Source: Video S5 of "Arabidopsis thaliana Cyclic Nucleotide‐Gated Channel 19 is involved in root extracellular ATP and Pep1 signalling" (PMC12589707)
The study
The authors test whether the plasma-membrane channel subunit CNGC19 takes part in calcium signalling in Arabidopsis thaliana roots exposed to two damage-associated signals, extracellular ATP and the immunopeptide Pep1. They image wild-type (Col-0) and cngc19-1 loss-of-function roots, with control solutions filmed separately.

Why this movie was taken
It is the representative wild-type (Col-0) root for the Pep1 treatment. The root expresses the cytosolic, single-wavelength calcium sensor GCaMP3 (35S promoter; green, brighter when cytosolic free calcium rises). One panel shows one root including its tip. Images were taken every 5 s for 300 s (61 frames); the clock at top right runs from 0 to 5 min. At 50 s (about the 11th frame), 1 µl of Pep1 (1 µM according to the figure legend) was added directly to the root tip. The drop itself may disturb the root or the focus. Scale bar 250 µm.

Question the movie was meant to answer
Does GCaMP3 fluorescence in a wild-type root change after Pep1 is added, and if so when, where and for how long?

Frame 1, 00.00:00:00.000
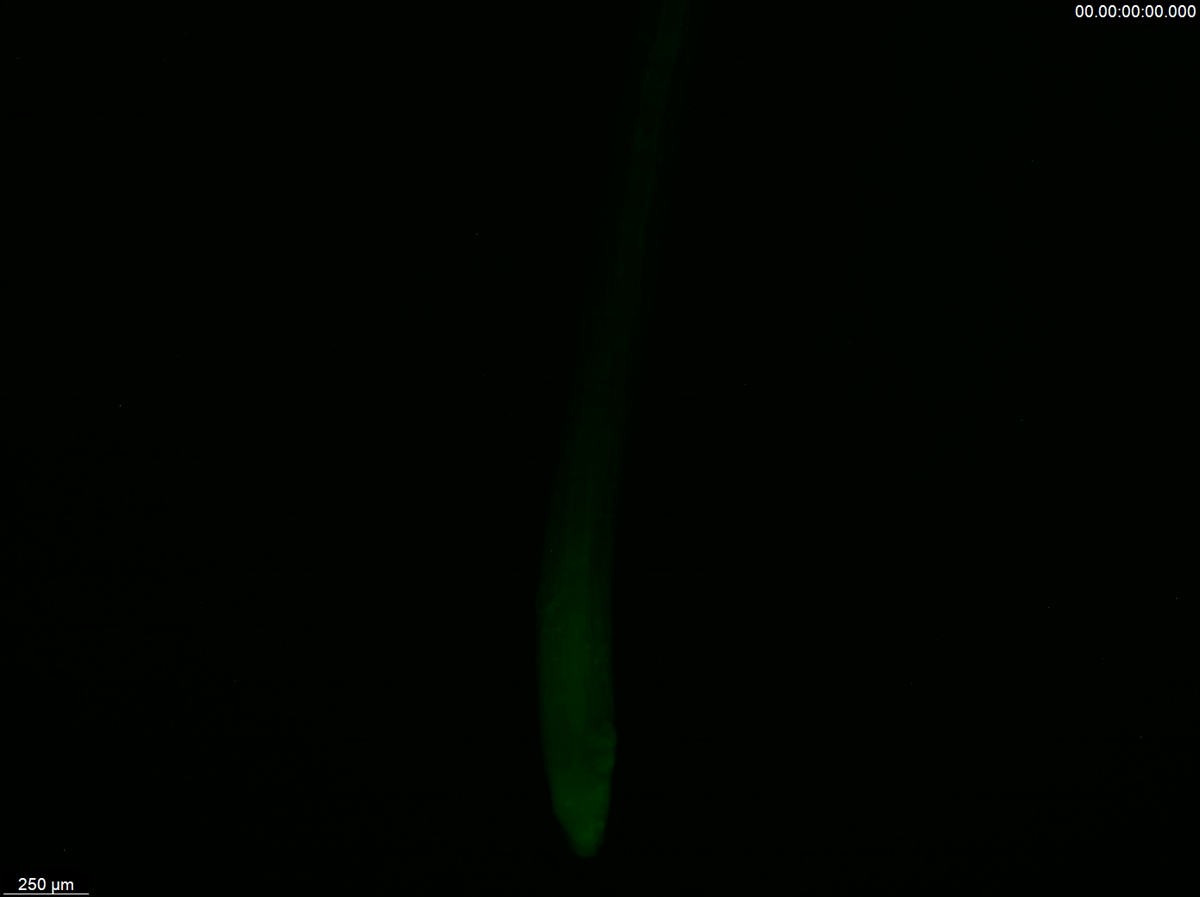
This wild-type Arabidopsis root is at rest, before any peptide: its cells probably hold cytosolic calcium near 100 nM, the level known from other work, against far higher concentrations in the wall and vacuole. Opening a channel lets calcium run down that gradient, and pumps and exchangers then clear it. GCaMP3 is dim along the whole root, with no local flash or travelling front. The sensor is somewhat brighter in the cap and meristem than in the older root shootward. Because it reads at one wavelength, this need not mean higher calcium there; meristem cells are small and packed with cytoplasm, whereas elongated cells hold a thin cytoplasmic layer around a large vacuole. A small bulge on one flank near the tip is probably loosening lateral root cap cells.

Pep1 is normally released from its precursor when cells are damaged. In other work, neighbouring cells detect it through the receptor kinases PEPR1 and PEPR2, which act with co-receptors such as BAK1 to trigger calcium entry and defence. CNGC19 is a candidate entry channel, intact in this root. The experiment will ask whether, where and for how long calcium rises after 50 s; this single frame sets only the starting brightness.

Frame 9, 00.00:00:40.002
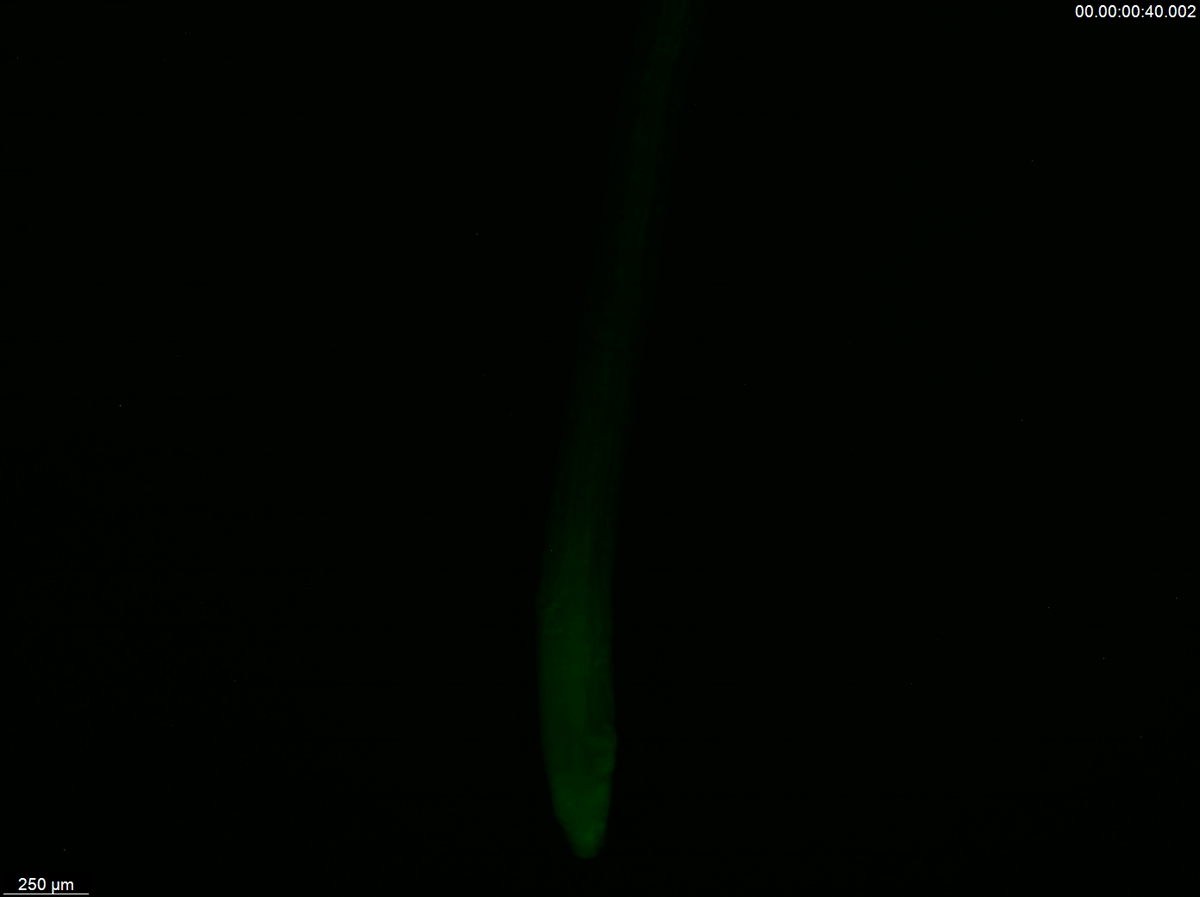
The root stays at rest through the first 40 s, with calcium entry and removal apparently in balance. GCaMP3 brightness holds steady in the cap, the meristem and the older root, and no flash or front rises above the slight flicker between images. Repeated illumination has therefore neither set off a visible calcium response nor noticeably bleached the sensor, and the root shows no spontaneous wave that could later be mistaken for a Pep1 response. Brief calcium changes in single cells could still be missed at this magnification.

The brighter tip also keeps its pattern, as expected if it mainly reflects cytoplasm-rich cells rather than an ongoing calcium signal, though a steady difference in calcium would look the same. Pep1 arrives in about 10 s, so this is a stable baseline for judging any rise. It cannot control for the touch of the drop itself, which is what the separately filmed control solution is for.

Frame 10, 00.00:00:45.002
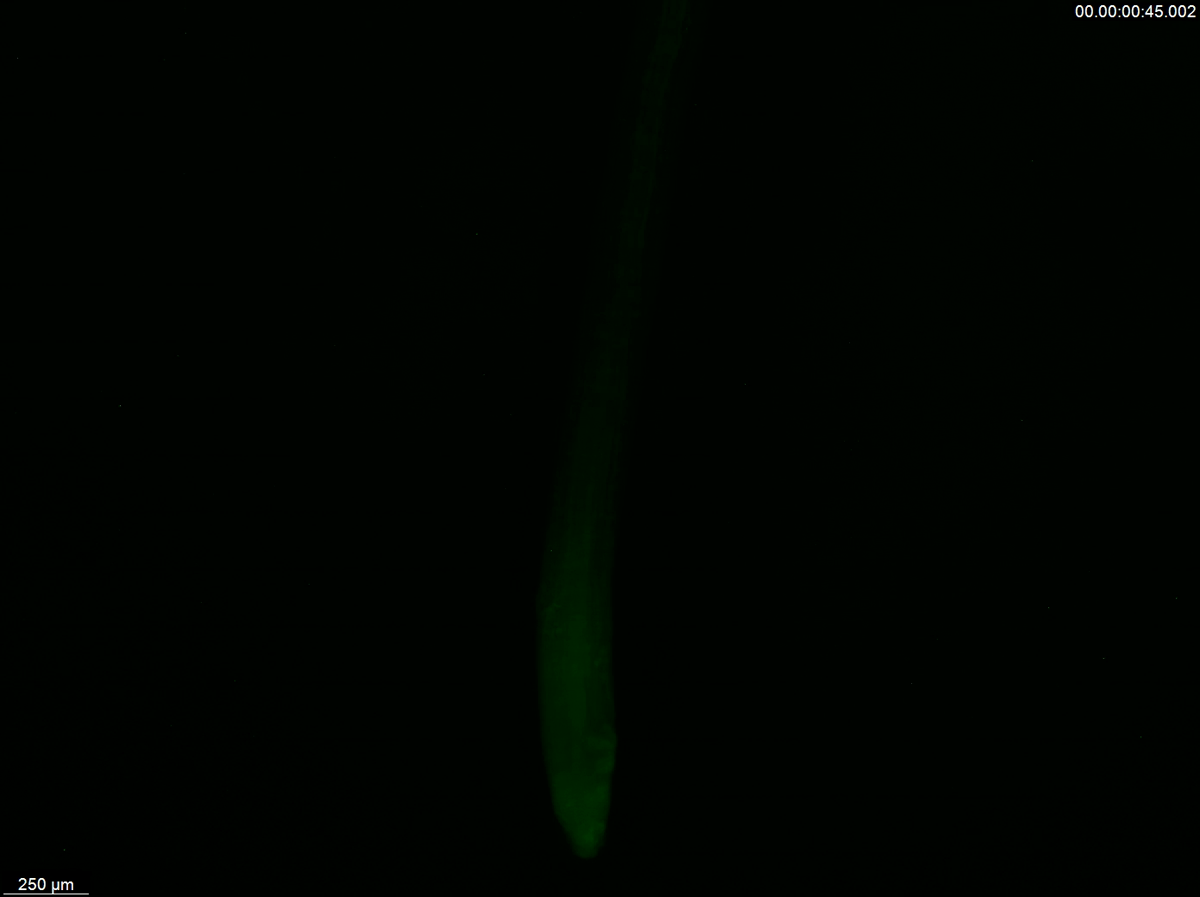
The root is still at rest 5 s before Pep1 is due: GCaMP3 brightness in the cap, the meristem and the older root matches that at 40 s, so cytosolic calcium shows no detectable net change anywhere along the organ. The root also holds its position and outline, including the small bulge near the tip, which gives no sign that the drop has already touched it.

This is probably the last image before the peptide, so it serves as the closest reference for timing. With one image every 5 s, the start of any rise can be placed only to within about that interval, and the peptide must also diffuse through the wall to reach its receptors. A rise that begins at the tip and then moves shootward could therefore reflect either spreading peptide or a signal passed between cells.

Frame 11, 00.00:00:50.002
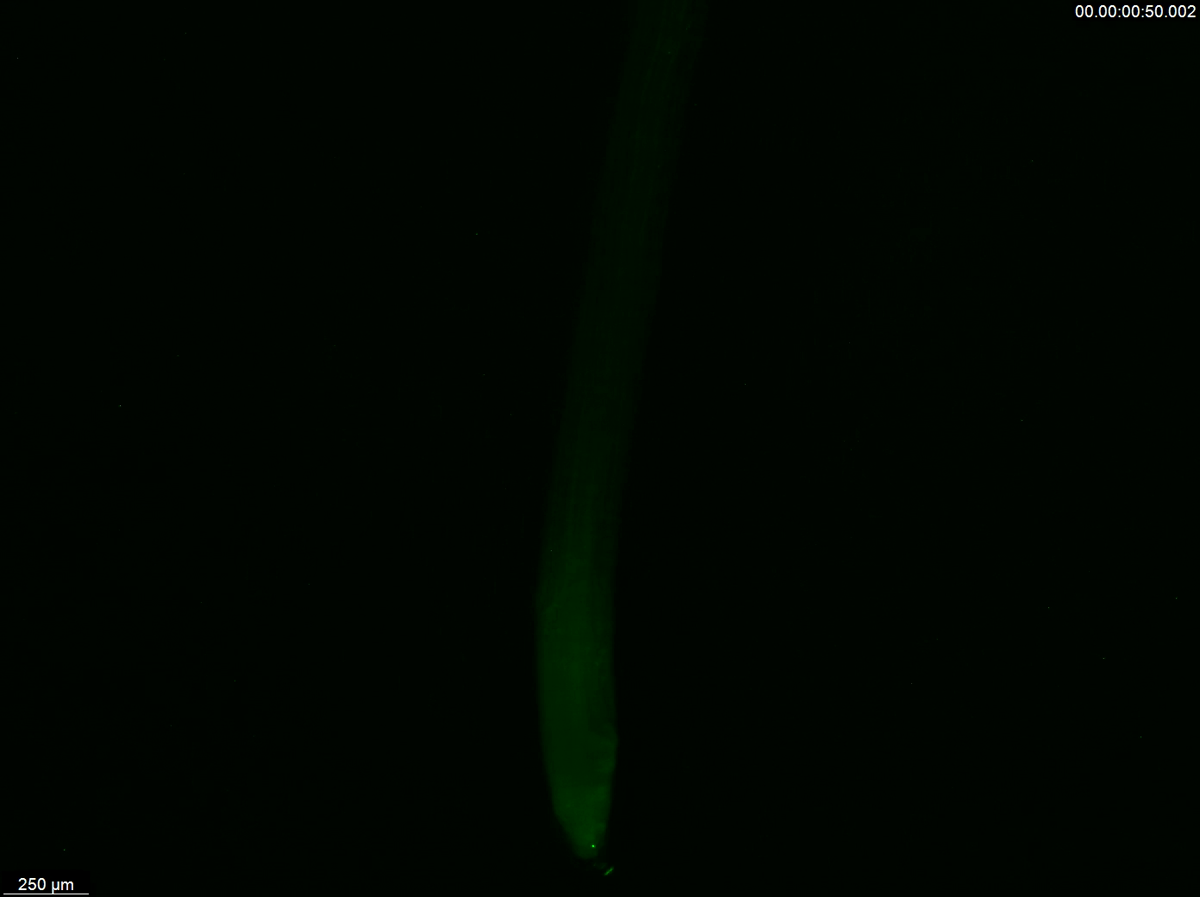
The drop has probably just reached the root, but its cells show no clear calcium response yet. GCaMP3 brightness in the cap and meristem is close to its level 5 s earlier. The older root looks slightly brighter and also wider, and the surrounding medium has lifted a little too. Root tissue cannot thicken that much in 5 s, so the added liquid has probably changed the focus and optical path. A small calcium rise hidden beneath this shift cannot be excluded.

Two compact bright specks have appeared, one on the cap and one just beyond it. They are probably particles or shed cap material carried by the liquid, although a brief rise in a single cap cell could explain the one on the root.

Pep1 may only now be entering the walls, where PEPR1 and PEPR2 would meet it. Because the optics changed with its arrival, a convincing response must exceed this new brightness level or travel through the tissue.

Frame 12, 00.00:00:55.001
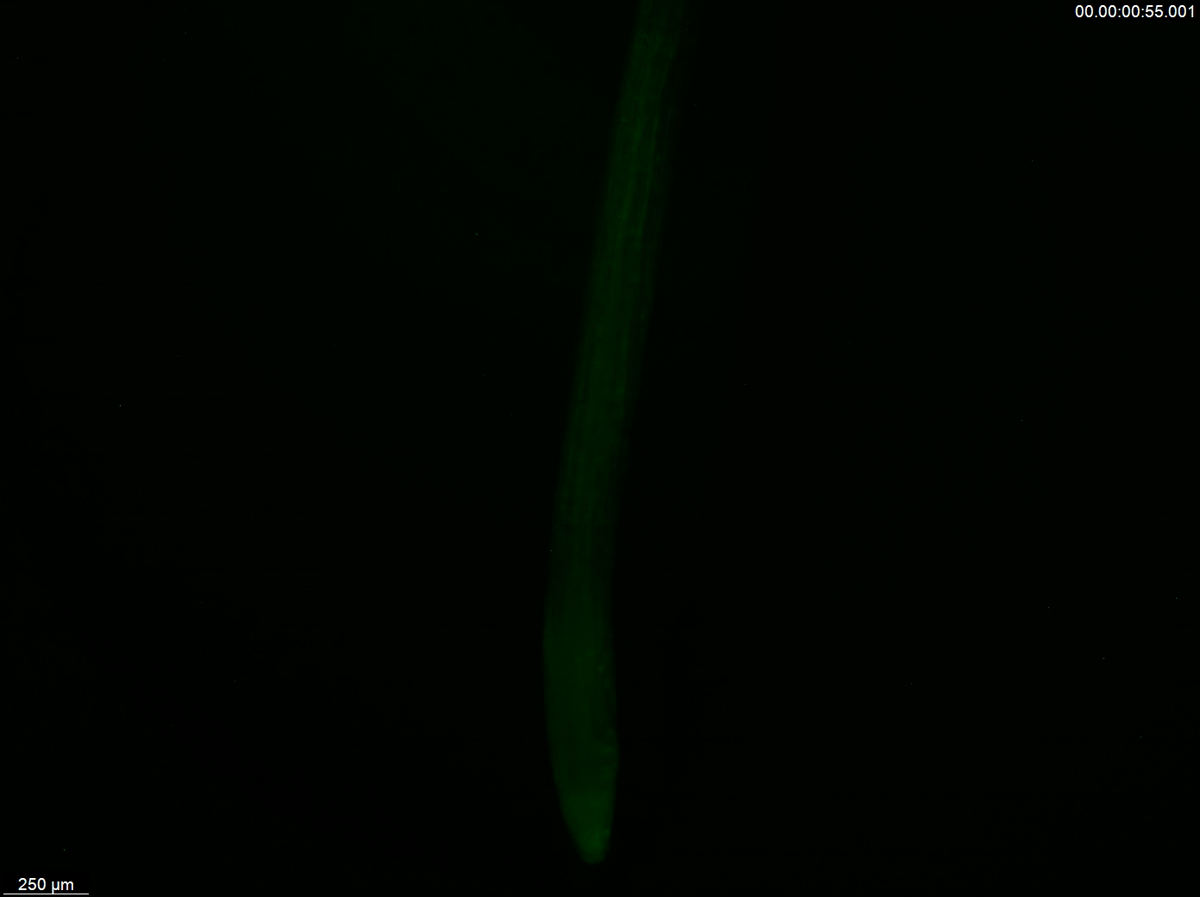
Calcium is probably already rising in the older root, about 5 s after the drop. GCaMP3 brightens from about 1 mm behind the tip shootward, where the light summed across the root's width is roughly five times its resting level and about twice that at 50 s. The stretch has also become narrower and sharper, with lengthwise cell files resolved, so it has partly come back toward focus. Refocusing concentrates sensor light rather than adding to it, so a real rise is the better reading, though the changed optics leave its size uncertain. The cap and meristem are some 15-20% dimmer than at rest, probably because the liquid alters the light path there rather than because calcium falls.

A rise this early, far from the tip at which the drop was aimed, could be a touch or wetting response: in other work, liquid alone gives root tips a rapid, single calcium transient (PMC7570281). Pep1 could explain it only if the drop had already spread along the root.

Both specks have gone, which favours loose particles, although a brief flash in one cap cell remains possible.

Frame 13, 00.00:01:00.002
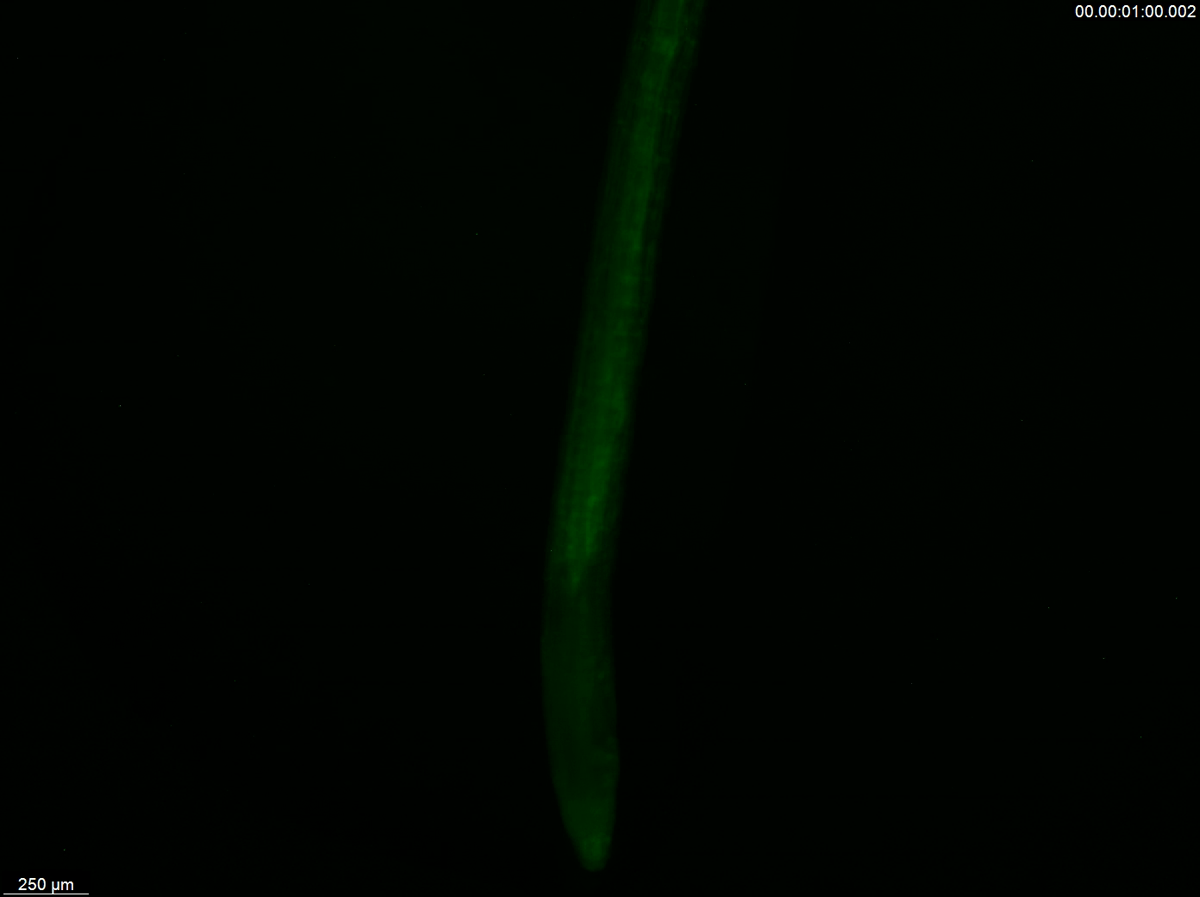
The calcium rise in the elongated part of the root grows steeply and extends tipward, 5-10 s after the drop. GCaMP3 gains about half again in the older root and more than doubles near 1 mm, so the bright stretch now runs from roughly 0.8 mm behind the tip to the edge of view, while the cap and meristem stay dim. The root barely moves, so refocusing alone is unlikely to explain this sharply bounded rise.

Over a millimetre of older root brightens together, so no direction of spread can be read there; only the tipward limit moves, by roughly 0.1-0.2 mm. The drop may have wetted that length at once, or a fast signal may have run along it. Central files are brightest and end in a point tipward, perhaps marking inner tissues, although the root is also thickest there.

Calcium entry through plasma-membrane channels is the probable source. Pep1 perception through the PEPRs could open them, with young elongated cells more competent than the meristem, but so early an onset also fits touch or wetting; the control solution must separate these.

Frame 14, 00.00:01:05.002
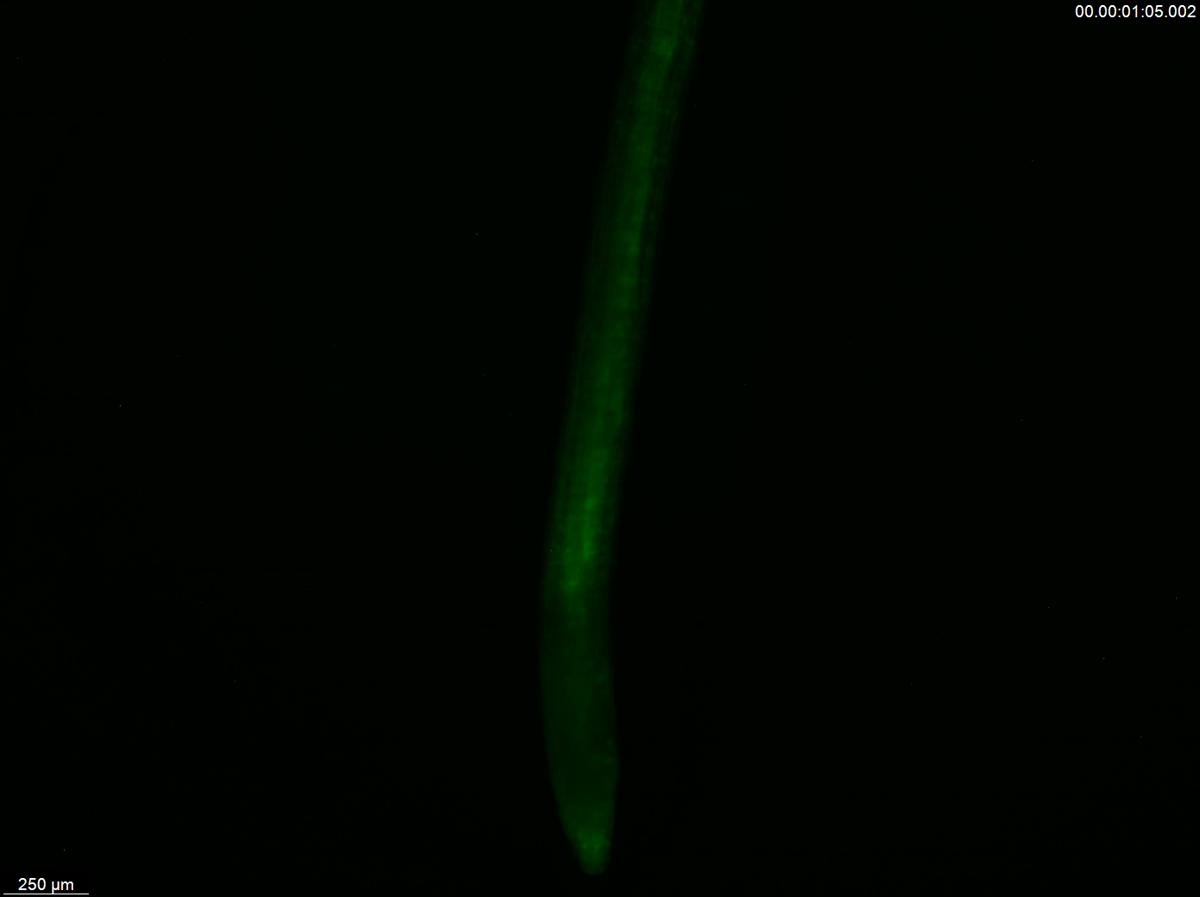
Calcium is now rising at a second, separate site, the root cap, while the response in the elongated cells becomes concentrated at its tipward end. GCaMP3 brightens in a patchy cluster within about 100 µm of the apex, probably cap cells and perhaps the tissue just beneath them. The meristem between the two sites stays dim, so no visible front links them. The cap has probably begun its own response to the liquid or peptide, 10-15 s after the drop and later than the older root.

About 0.8-1 mm behind the tip, the central files brighten further and the pointed end fills in, its edge creeping only some 60 µm tipward. Farther shootward, GCaMP3 dims slightly. Pumps and exchangers may already be outpacing calcium entry there, although a small focus change could contribute. This early fading would suit a brief touch or wetting response, whereas the cap's delayed rise leaves more time for Pep1 perception; neither cause is established.

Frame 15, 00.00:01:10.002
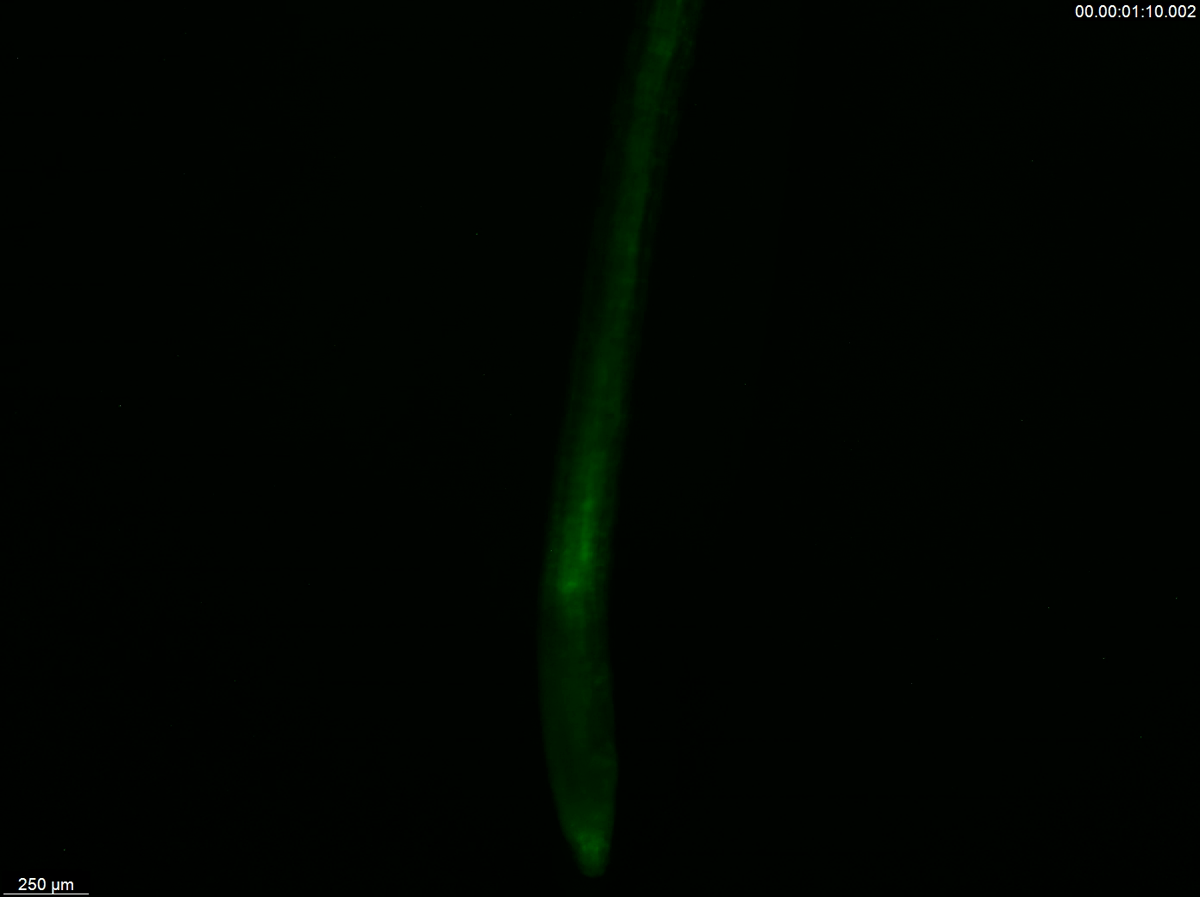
Calcium is already returning toward rest in the older root but still climbing in the young elongated cells about 0.8-0.9 mm behind the tip. Shootward, GCaMP3 loses roughly 30% in 5 s, most of all in the outer cell files, leaving a narrower central strand. The root has hardly moved, so the fading that began at 65 s is probably real recovery, with pumps and exchangers outpacing entry. The outer cells may have had a shorter calcium rise than the inner tissues, although the thicker centre also stacks more sensor along the line of sight.

At the tipward end, central files gain about a quarter, so the brightest part of the response shifts from about 0.95 to 0.86 mm behind the tip, while its leading edge creeps only some 20 µm. The response is therefore passing slowly to younger cells rather than sweeping through them as a fast wave. The cap cluster persists, making a one-frame flash unlikely, while the meristem brightens little if at all. The sites follow different time courses, and whether Pep1 drives either remains open.

